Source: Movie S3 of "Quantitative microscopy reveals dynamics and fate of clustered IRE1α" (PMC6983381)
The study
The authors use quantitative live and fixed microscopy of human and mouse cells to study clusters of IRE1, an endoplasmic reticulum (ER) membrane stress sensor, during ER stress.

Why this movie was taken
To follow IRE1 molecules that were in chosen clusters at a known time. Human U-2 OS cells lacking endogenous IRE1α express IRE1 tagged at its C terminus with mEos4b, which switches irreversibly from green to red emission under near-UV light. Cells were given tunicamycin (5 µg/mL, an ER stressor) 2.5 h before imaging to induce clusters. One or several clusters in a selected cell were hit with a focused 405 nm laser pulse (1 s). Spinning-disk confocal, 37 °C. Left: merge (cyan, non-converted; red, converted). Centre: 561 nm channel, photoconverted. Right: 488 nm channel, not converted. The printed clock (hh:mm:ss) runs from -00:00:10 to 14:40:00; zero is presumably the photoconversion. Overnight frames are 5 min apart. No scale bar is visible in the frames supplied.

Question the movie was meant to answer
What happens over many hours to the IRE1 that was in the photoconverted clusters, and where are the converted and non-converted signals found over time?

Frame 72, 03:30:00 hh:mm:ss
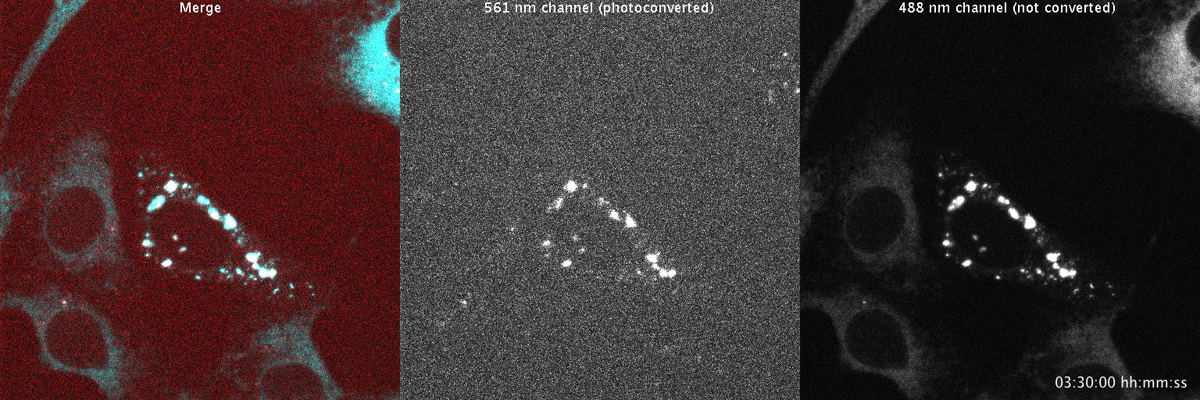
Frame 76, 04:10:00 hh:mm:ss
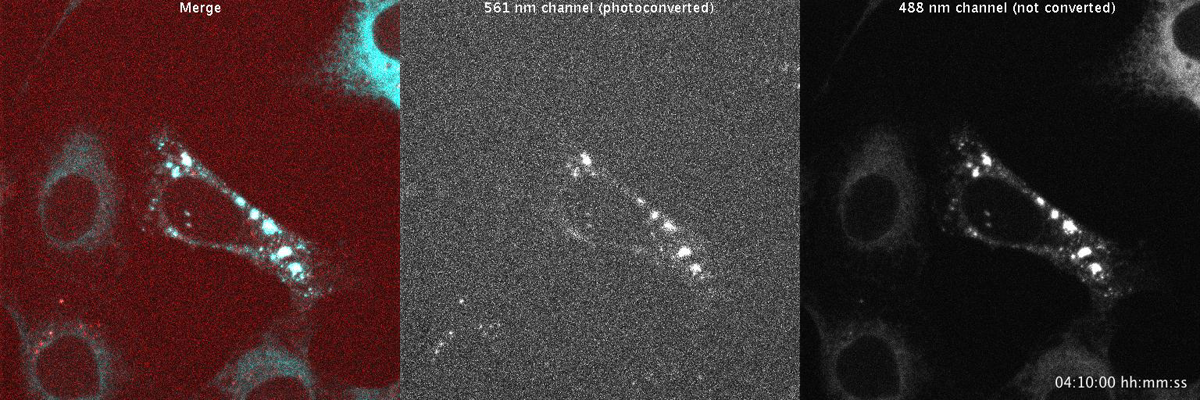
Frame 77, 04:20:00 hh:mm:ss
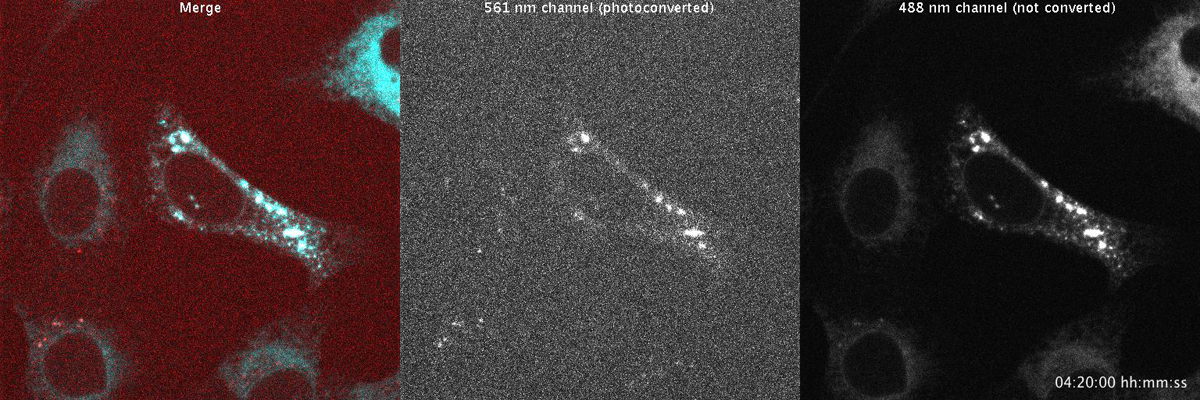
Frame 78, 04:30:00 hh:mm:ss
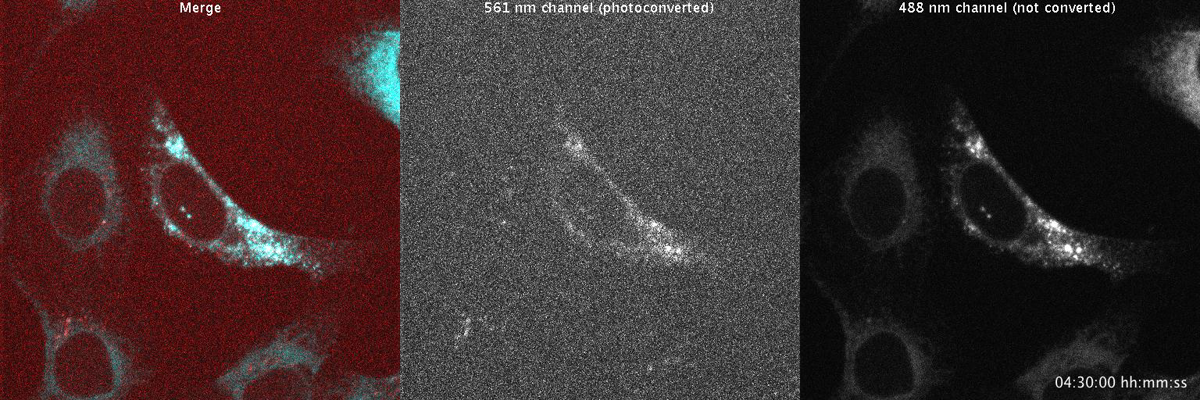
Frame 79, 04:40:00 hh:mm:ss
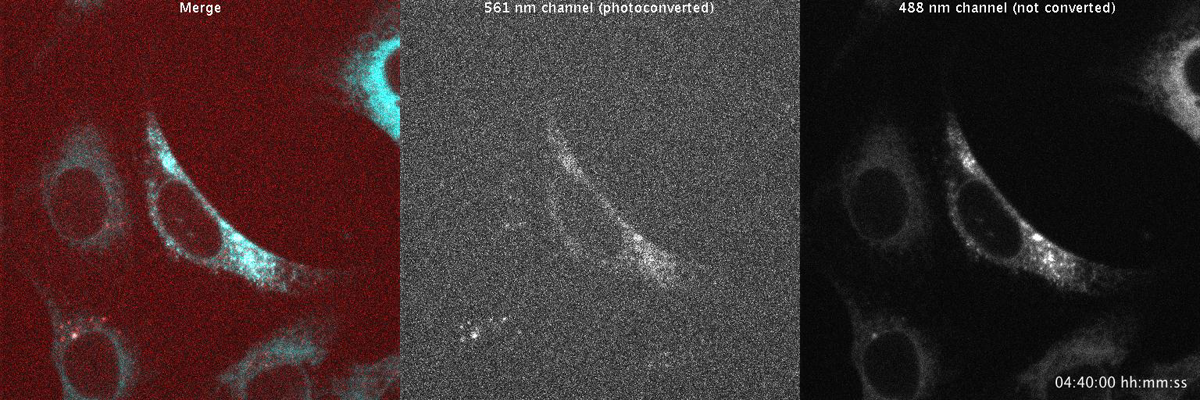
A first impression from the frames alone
Clusters stable for over three hours dissolve almost together. Frames: large IRE1 clusters persist to about 03:30, begin fading at 03:40, and most are gone between 04:20 and 04:50 while both cohorts fill the ER and nuclear envelope. Separate bodies of different size and converted share fade in the same short window. Established: IRE1 signalling can attenuate under prolonged stress. Inference: a cell-wide switch, such as dephosphorylation, BiP rebinding or a fall in free IRE1 below a clustering threshold, fits better than independent ageing of each cluster. That clusters release IRE1 is what the movie tested; the synchrony and steepness are the part worth a second look.

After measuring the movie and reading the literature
Stress-sensor clusters fade within one short window
In one stressed human cell, bright clusters of the stress sensor IRE1 lasted more than three hours and then all disappeared over about an hour and a half as the protein spread back through the ER, which the source paper already reports; close synchrony could be measured only for the 8 largest clusters, and 2 of 3 readable cells in another movie lost theirs slowly over hours.

What could not be tested comes first. The video is clipped, single-plane and sampled every 10 minutes, with no phosphatase or chaperone perturbation, so the cause of dissolution is unknown here.

What is seen, in 1 of 1 target cell: IRE1 clusters hold about half of the displayed green signal from 50 to 210 minutes, and that share falls from 0.49 at 220 minutes to 0.06 at 310. Both colours then fill the ER and nuclear envelope. Focus drift is an unlikely cause: a neighbour softens modestly and recovers while the clusters stay gone. The short window is therefore confirmed.

Synchrony is only partly confirmed. I first compared eight hand-tracked bodies with one-at-a-time loss, but those were bodies I could still find, so that comparison is biased and I withdraw it. Following every body detected at 220 minutes instead, the 8 largest kept 60-78% of their signal by 260 minutes, though on average 41% of their core pixels are clipped. The smaller ones were not in step: 6 of 24 had almost vanished and 9 of 24 had hardly changed, with linking errors and fusion adding scatter. Bodies of intermediate size became scarce before the largest faded.

Movie S1 is mixed. Of three cells I can read, one clears in about an hour and a half while its neighbours keep their clusters, and two thin out over more than four hours and still hold clusters at the end. That is close to what the first reader said would refute a general rule, so I make no claim beyond this cell.

A cell-level loss of cluster stability remains the best account of this cell (about 0.6). The variant in which free IRE1 falls below a threshold is disfavoured, because diffuse signal rises about threefold. Cell spreading happens at the same time and totals in both channels rise and then fall, so intensities carry that uncertainty. Dephosphorylation, chaperone rebinding and same-age clocks are not separated.

The source paper has the core: Fig. 6B shows this cell, Fig. 6C brackets dissolution in six cells, and the text proposes a regulatory switch. Fig. S7 indicates that red loss is mainly bleaching. Other papers opened report IRE1 de-oligomerisation in other settings. What remains new is a clipped per-cluster measurement in one cell.

Verdict: real, already interpreted by its authors, and less synchronous than the first reader thought.

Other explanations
(1) Same-age or independent clocks: about 0.2. For: clusters nucleate together (paper), small bodies differ, and 2 of 3 S1 cells are slow. Against: the 8 largest fade alike, and cells stressed together differ by hours.
(2) Fall in free IRE1 below a threshold: about 0.05. Diffuse signal does not fall before or during loss in either channel; spreading limits this test.
(3) Cell spreading disperses clusters: about 0.08; coincident, causality untested.
(4) Focus loss or leaving the plane: about 0.04. The neighbour did soften modestly, but diffuse signal rose and clusters did not return after sharpness recovered.
(5) Bleaching or degradation as main cause: about 0.03. 488 total rises while clusters fade to 270 min; Fig. S7 shows red loss is mainly bleaching. The late decline in both totals is not explained here.

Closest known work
Nearest: PMC6983381 (source, opened): same cell, same dissolution, same switch inference. Left as new: only the per-cluster measurement in one cell, and that is clipped.
PMC9217129 (passages opened): endogenous IRE1 small oligomers return to dimers by 24 h tunicamycin; no large clusters.
PMC12330662 (passages opened): light-driven IRE1 puncta disappear minutes after light off; imposed switch.
PMC2897766 (passages opened): yeast Ire1 FRET to baseline in 60-90 min after washout, slower without BiP binding.
PMC5733394 (passages opened): ERdj4/BiP monomerise the lumenal domain in vitro over 30-60 min.
PMC11480506 (passages opened): lumenal-domain condensates in vitro; nothing on dissolution in cells in the passages read.
PMC13738566 (only the short record, no matching text).
Li 2010 and Chang 2018, cited by PMC9217129, were not opened.

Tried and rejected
Automatic segmentation lost the cell after frame 54; replaced by hand outlines, of which 0, 20 and 130 min cut off part of the cell and are not used. Per-cell territories in Movie S1 mixed neighbours; the follow-up ROI served for one cell, and its comparison ROI is not used after about 13.5 h. The all-or-none comparison from hand-tracked bodies was withdrawn for survivor bias after the unselected tracking. No dependence of loss on converted share was found (rho 0.45, p 0.26, n=8), too few to exclude one. Breakup into many small bodies is not decided: small-blob number rises from 21-28 to 35 at 230 min, which spreading could also give.

